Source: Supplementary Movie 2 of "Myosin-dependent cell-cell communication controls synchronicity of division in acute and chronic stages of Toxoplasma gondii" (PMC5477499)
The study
The authors deplete or delete parasite myosins and examine the effects on motility, cell shape, and growth and division inside the parasitophorous vacuole, the compartment in which the parasites multiply in a host cell. They use fluorescence recovery after photobleaching (FRAP) to ask whether parasites in one vacuole exchange material.

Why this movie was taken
It extends the FRAP tests to vacuoles with many parasites. All are type I (RH strain) tachyzoites expressing YFP (green), with no myosin deletion; host cells are not labelled. Three panels sit side by side: left, a vacuole labelled 16 parasites; middle and right, vacuoles labelled 32 parasites. The general protocol is three images, two bleaches at full 488 nm laser power on a chosen area, then images every 5 or 10 s; the interval for this movie is not stated. The printed clock ends at 03:00, probably min:s. The left panel is black in the last frame. The bleached areas are not described; no scale bar is given.

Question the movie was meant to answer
After bleaching, how does fluorescence change over time in the bleached area and in the other parasites of the same vacuole, and does this differ between the panels?

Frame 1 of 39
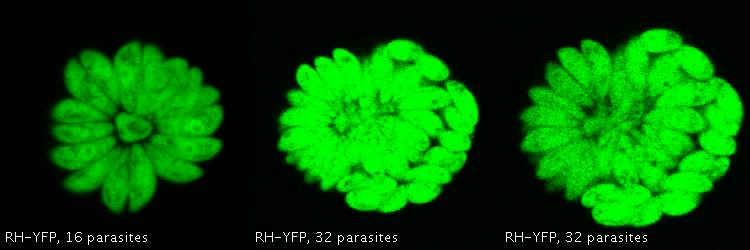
Each vacuole here holds a clone of Toxoplasma tachyzoites descended from one invader. Tachyzoites divide by endodyogeny, building two daughters inside each mother, and counts of 16 and 32 fit four and five synchronous rounds. From other work, sisters can stay joined at their basal ends through the residual body, with actin and myosins (notably MyoI and MyoJ) needed for that connection, and the sharing of soluble proteins may help keep their cycles in step. YFP, presumably free in the cytosol, tests this: if cytoplasm is continuous, a bleached parasite should regain signal as its connected siblings lose it; an isolated one should stay dark.

The 16-parasite vacuole is an orderly rosette, its tachyzoites radiating from a YFP-containing central body with a dimmer core, either the residual body or a parasite seen end-on. All its parasites fluoresce similarly, so this looks like the pre-bleach state. Both larger vacuoles combine a rosette with a rim of parasites lying at other angles. In the right one, the rosette is dimmer than the rim, which could reflect depth, an earlier bleach or separate YFP pools. The middle vacuole and the right one's rim look near saturation, which could mask small losses. Connections themselves cannot be resolved.

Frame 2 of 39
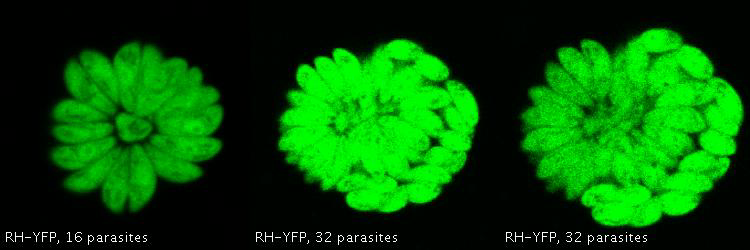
No parasite has visibly lost its YFP, so all the vacuoles still seem to be in their baseline images. In the 16-parasite rosette, every tachyzoite and the central body dim together, by only about 5%. Cytosolic exchange would redistribute YFP from one parasite to another, so this even dip more likely reflects mild imaging bleaching or a small focus shift. The tachyzoites keep their positions, as expected for non-motile intracellular parasites over seconds.

One earlier reading needs correcting: the two 32-parasite panels match almost parasite for parasite, in both rosette and rim, once the right one is taken as slightly more magnified, so they show one vacuole recorded twice rather than two vacuoles. The rosette's dimness relative to the rim in the right panel then favours a prior bleach drawing on a YFP pool shared within the rosette but not with the rim. That remains an inference, since focus or detector settings could differ between recordings.

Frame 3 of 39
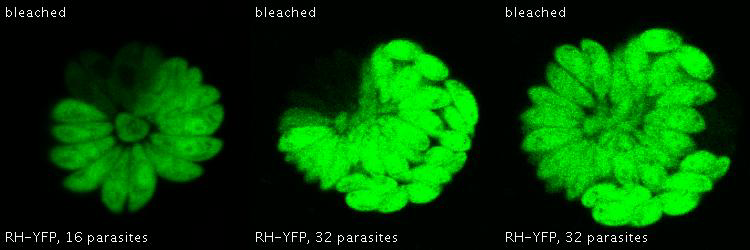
Bleaching has now destroyed YFP in selected groups of tachyzoites, setting up the gradient that will test for exchange. The darkening is laser damage to the fluorophore, not export or parasite death. In the 16-parasite rosette, a few adjacent tachyzoites fall to a faint residual while most siblings lose only about a tenth. The central body, next to the bleached group, dims by about a third, either because the laser caught it or because it has already given YFP to the bleached parasites. In the middle panel, a sector of the rosette goes nearly black. A parasite at its edge dims fairly evenly along its length, probably because soluble YFP mixes within one cell faster than the imaging interval, though stray bleaching could contribute.

In the right panel, the bleach instead hits rim parasites. The rosette parasites next to them dim slightly, probably from stray light, and the rest of the rosette shows no clear loss. The sector darkened in the middle panel is filled, at the rosette's lower level, in the right panel. With the right panel a later recording of the same vacuole, that supports YFP sharing within the rosette but little with the rim. Recovery itself is not yet visible.

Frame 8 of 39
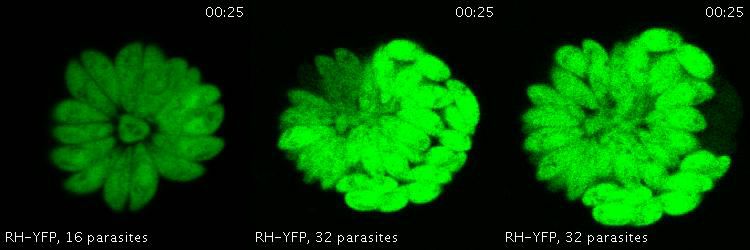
The 16-parasite rosette is behaving as one connected cytoplasm. Its bleached tachyzoites reach about half their siblings' YFP level within 5 s, two thirds by 10 s and nine tenths by 25 s, while the siblings dim and the central body brightens slightly. Slow synthesis of new YFP could not act this fast, and neither it nor fluorophore self-recovery would drain the siblings. YFP probably diffuses through narrow basal connections, slowing as the gradient flattens.

In the middle vacuole, the bleached rosette sector refills more slowly and unevenly. Most of its tachyzoites brighten clearly, but one in the middle of the sector lags at about a third of the level of the recovering parasites on either side. The unbleached rosette parasites nearest the sector begin to dim toward the level seen in the right panel, strengthening the idea that the right panel is a later recording. The adjoining rim shows no visible loss, though saturation could hide a small one.

In the right panel, bleached rim parasites gain a faint signal in the first seconds and then almost stop, despite bright neighbours, so lying side by side is not enough for exchange. They probably have few or no open connections to the rosette. Reversible photobleaching of the fluorescent protein could supply that small early gain (such switching is known, PMC4169462).

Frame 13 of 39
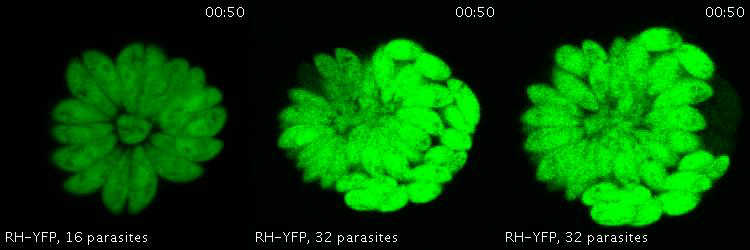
The 16-parasite rosette is now close to equilibrium: its tachyzoites and central body differ little in YFP, and a slightly brighter area among the siblings has nearly levelled out. With the gradient almost gone, net exchange has little left to move.

In the middle vacuole, the bleached rosette sector is still refilling. Its partly recovered tachyzoites gain substantially more YFP over 25 s yet stay below most unbleached siblings, so exchange continues here after the smaller rosette has nearly finished. Narrower connections, a longer route through several parasites, or a larger bleached volume could each explain the delay. The lagging tachyzoite remains dim between recovering neighbours on both sides, gaining only a little. Its lag argues against fluorophore self-recovery as the source of its neighbours' gain and suggests that its own link is very restricted.

The right panel's bleached rim parasites also stay dark, with no convincing further gain, which strengthens the case that they are isolated from the rosette on this timescale.

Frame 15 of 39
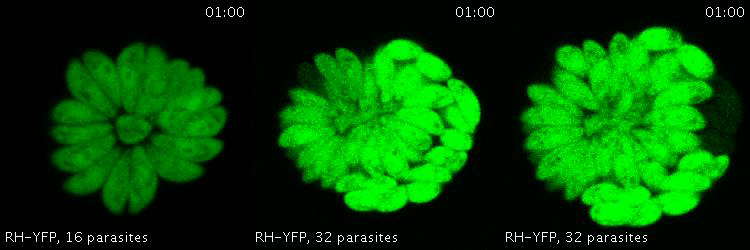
Over these 10 s the vacuoles change little, as expected once the fast phase of YFP exchange has passed. The 16-parasite rosette stays nearly uniform, so any remaining diffusion between its tachyzoites would produce no visible net transfer.

In the middle vacuole, the partly recovered tachyzoites still gain YFP, by roughly 5 to 10%, and remain dimmer than most unbleached siblings. The gradient has therefore not run out, and the slow pace points to resistance between parasites, probably at narrow basal links, rather than to slow mixing inside each one. The lagging tachyzoite between them stays dim, with a very small rise.

In the right panel, small brightness changes across the unbleached rosette come and go and probably reflect focus or noise. The bleached rim parasites remain dark, still showing no detectable supply from either the rosette or neighbouring rim parasites.

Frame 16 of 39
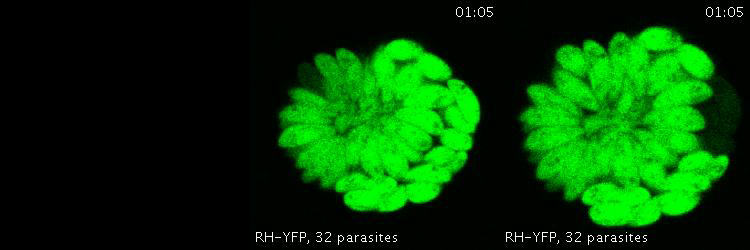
The 16-parasite vacuole leaves the record here. Its recording ends at 01:00, since the clock and label vanish along with every parasite, so the blackness is not YFP loss, lysis or egress. The rosette's last visible state is therefore its endpoint: bleached tachyzoites, siblings and central body at nearly the same YFP level, with only a slight unevenness left. That shows extensive sharing within about a minute, but not whether the remaining differences would have disappeared.

The middle vacuole changes only slightly over these 5 s. Its partly recovered tachyzoites edge upward but still sit below most unbleached siblings, and the lagging one is at about a third of its neighbours' level. In the right panel, the rosette's slight brightening is within its usual flicker, and the bleached rim parasites remain dark beside bright neighbours. Both fit slow exchange across restricted links within the rosette, and little or none reaching the bleached rim parasites.

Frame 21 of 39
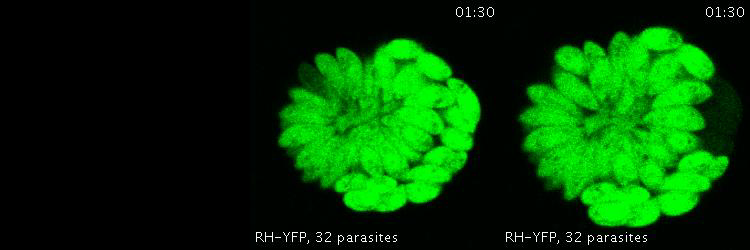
The middle vacuole is still evening out its YFP: the partly recovered tachyzoites brighten gradually over these 25 s, and the step between them and their unbleached rosette siblings narrows without closing. A slow, continuing rise with no sudden jump fits diffusion through links that stay open but narrow, with the flux shrinking as the gradient does. The lagging tachyzoite in the middle of the sector also gains YFP, by about a fifth, in a steady rise that exceeds noise. Its link is therefore probably very restricted rather than closed, though light spilling from brightening neighbours could add to the gain.

In the right panel, the bleached rim parasites show no gain, so the contrast with the middle rosette sector widens: YFP supply depends on which parasites are connected, not on how close they lie. Dark gaps near the centres of both rosettes shift in shape between frames, probably from small focus changes, and do not show connections opening or closing.

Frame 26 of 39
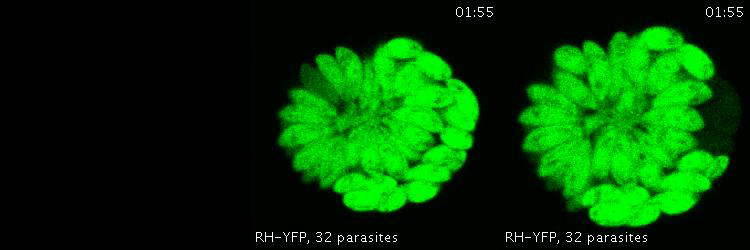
The middle vacuole's rosette is nearing the end of its visible YFP exchange. The better-recovered bleached tachyzoites now differ only slightly from the unbleached siblings nearest them, so little gradient remains there.

The lagging tachyzoite stands apart. It has brightened by about 30% over these 25 s, to nearly half its neighbours' level, and more of its body comes into view as a dim wedge reaching toward the rosette centre. The change in view points to a small focus shift, which may add to the gain, but the rise is steady and so favours slow YFP entry. The dimness runs along its length and ends sharply against its bright neighbours, as expected if YFP mixes freely inside the parasite but enters it very slowly. The bottleneck would then lie at its link to the rosette, not in its own cytoplasm.

In the right panel, the bleached rim parasites still gain nothing further after almost two minutes. The gaps sharpening between the rosette's lower tachyzoites probably reflect a small focus change or shift in position; they come without YFP loss, and do not show parasites separating.

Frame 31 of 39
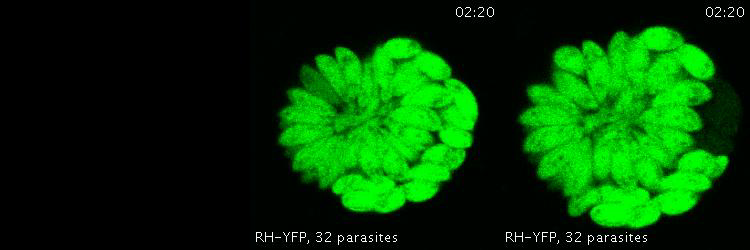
The lagging bleached tachyzoite in the middle vacuole keeps taking up YFP. Its wedge-shaped body brightens by more than a quarter over these 25 s and holds that gain, fairly evenly along its length, reaching about 60% of the level of its neighbours, which have almost stopped changing. A narrow, open link fits this, with YFP mixing inside the parasite faster than it enters. A slow focus drift could add to the rise, but the wedge keeps its outline. Most other bleached tachyzoites are almost level with their siblings, so parasites of one rosette differ widely in how fast they exchange.

In the right panel, the bleached rim parasites show no comparable gain, which argues against YFP recovering by itself and fits their isolation. Gaps among the rosette's tachyzoites and a parasite at the lower rim shift slightly in view, probably through focus, with no sign of separation.

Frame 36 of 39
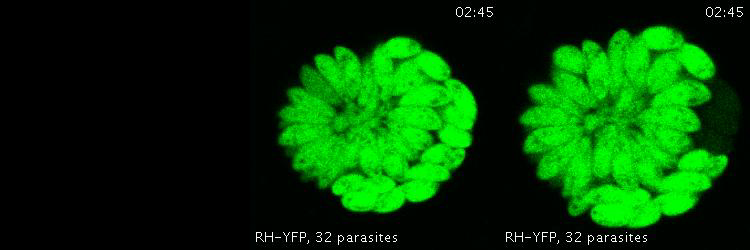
The larger vacuole still holds fast-connected and poorly connected parasites at 2 min 45 s, but the gap between them is closing. In the middle recording, most of the bleached rosette tachyzoites now match nearby unbleached siblings, so little net YFP flow should remain among them. The lagging one brightens by a further fifth or so over these 25 s and reaches about 70% of its neighbours' level, as a narrow open link would allow.

The gaps at the rosette centre have rearranged, so the optical section has probably moved slightly through the vacuole and may contribute to the gain. Even so, the lagging parasite brightens from tip to inner end, at every time point, while its neighbours barely change, so slow YFP entry remains the better explanation.

In the right panel, the bleached rim parasites still gain nothing detectable. The rosette's centre also changes in view without any sustained YFP loss, again more like focus or slight shifts in position than connections changing.

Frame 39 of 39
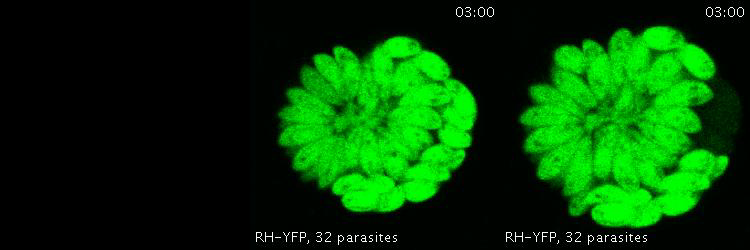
The larger vacuole ends the recording as a set of unequally connected parasites. In the middle panel, the rosette tachyzoites are nearly level, while the slow one gains still more YFP over these 15 s and ends at nearly 80% of its neighbours' level, having been almost black after the bleach. In the right panel, evidently a later recording of the same vacuole, its counterpart starts only slightly dimmer than its siblings, which favours a narrow but open link that equilibrates over longer than three minutes.

The right panel's bleached rim parasites finish almost as dark as just after bleaching, with only the faint early gain. They could still be joined to one another: a connected group bleached together would have no bright member to supply it. What they lack is a detectable route from the rosette or unbleached rim.

Together, the panels suggest rapid sharing in the 16-parasite rosette, slower and uneven sharing in the larger rosette, and isolated parasites at its rim. Some connections may be narrowed or lost as vacuoles grow, but so few recordings cannot establish when or how.

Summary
Tachyzoites descended from one invader can keep their cytoplasms joined, so soluble YFP drains from bright siblings into bleached ones at a rate set by the links between them. Bleaching comes between frames 2 and 3, at about 00:00. In the 16-parasite rosette, bleached tachyzoites reach about two thirds of their dimming siblings' level by 00:10 and nine tenths by 00:25. The vacuole is almost level when its recording ends at about 01:00.

In the middle vacuole, a bleached rosette sector refills over one to two minutes while the unbleached rosette dims, first near the sector. One tachyzoite in the middle of the sector lags but gains YFP steadily, reaching nearly 80% of its neighbours' level by 03:00. In the right panel, bleached rim parasites gain only a faint early signal, then stay dark beside bright neighbours. The two 32-parasite panels match parasite for parasite, so they show one vacuole recorded twice, evidently the middle one first. Connected parasites thus share YFP, whereas touching ones need not. The basal residual body is the likely route, known from other work (PMC6372287, PMC6785269) but not resolved here.

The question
The movie answers partly. Yes, recovery differs between panels. In the 16-parasite vacuole, bleached parasites recover within seconds as siblings lose YFP (frames 3–8), and the vacuole is nearly uniform by frames 13–15. In the middle panel, recovery is slower and uneven, most of it complete by frames 26–36, with one parasite still rising and dimmer than its neighbours at frame 39. The rosette loses YFP, but the rim shows no clear loss. In the right panel, the bleached rim rises faintly over about the first 25 s and then stays flat through frame 39, and the rosette shows no clear drain. Reversible photobleaching could explain that small early rise. Near-saturated signal may hide small losses. Bleach areas differ, and the 32-parasite panels are not independent, so parasite number cannot be isolated as the cause.

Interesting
First, the large vacuole seems divided into separate YFP pools: bleaching the rosette dims the rosette but not visibly the rim, and the bleached rim does not refill. Some lineages may lose their links as vacuoles grow. I am fairly confident of the separation, not of its cause. Bleaching one parasite at a time, with three-dimensional electron microscopy of the same vacuole, would map the links.

Second, one bleached tachyzoite fills far more slowly than the siblings on either side, fairly evenly along its length, which suggests a narrow but open link. Its gain is clear, but it speeds up after about 01:30, when the view of the parasite also changes, so focus may contribute or its link may have widened. Confidence in slow entry is fairly high, in the rate lower. Repeated bleaching of that parasite in z-stacks, using tracers of different sizes, would test it.

Third, the central body of the 16-parasite rosette dims by about a third at the bleach, then brightens slightly while the siblings dim, ending near their level. It therefore seems to exchange YFP with them and may be a residual body acting as a hub. Confidence is low, since it could be a parasite seen end-on. Bleaching it alone, with a residual-body or actin marker, would show whether siblings refill it.

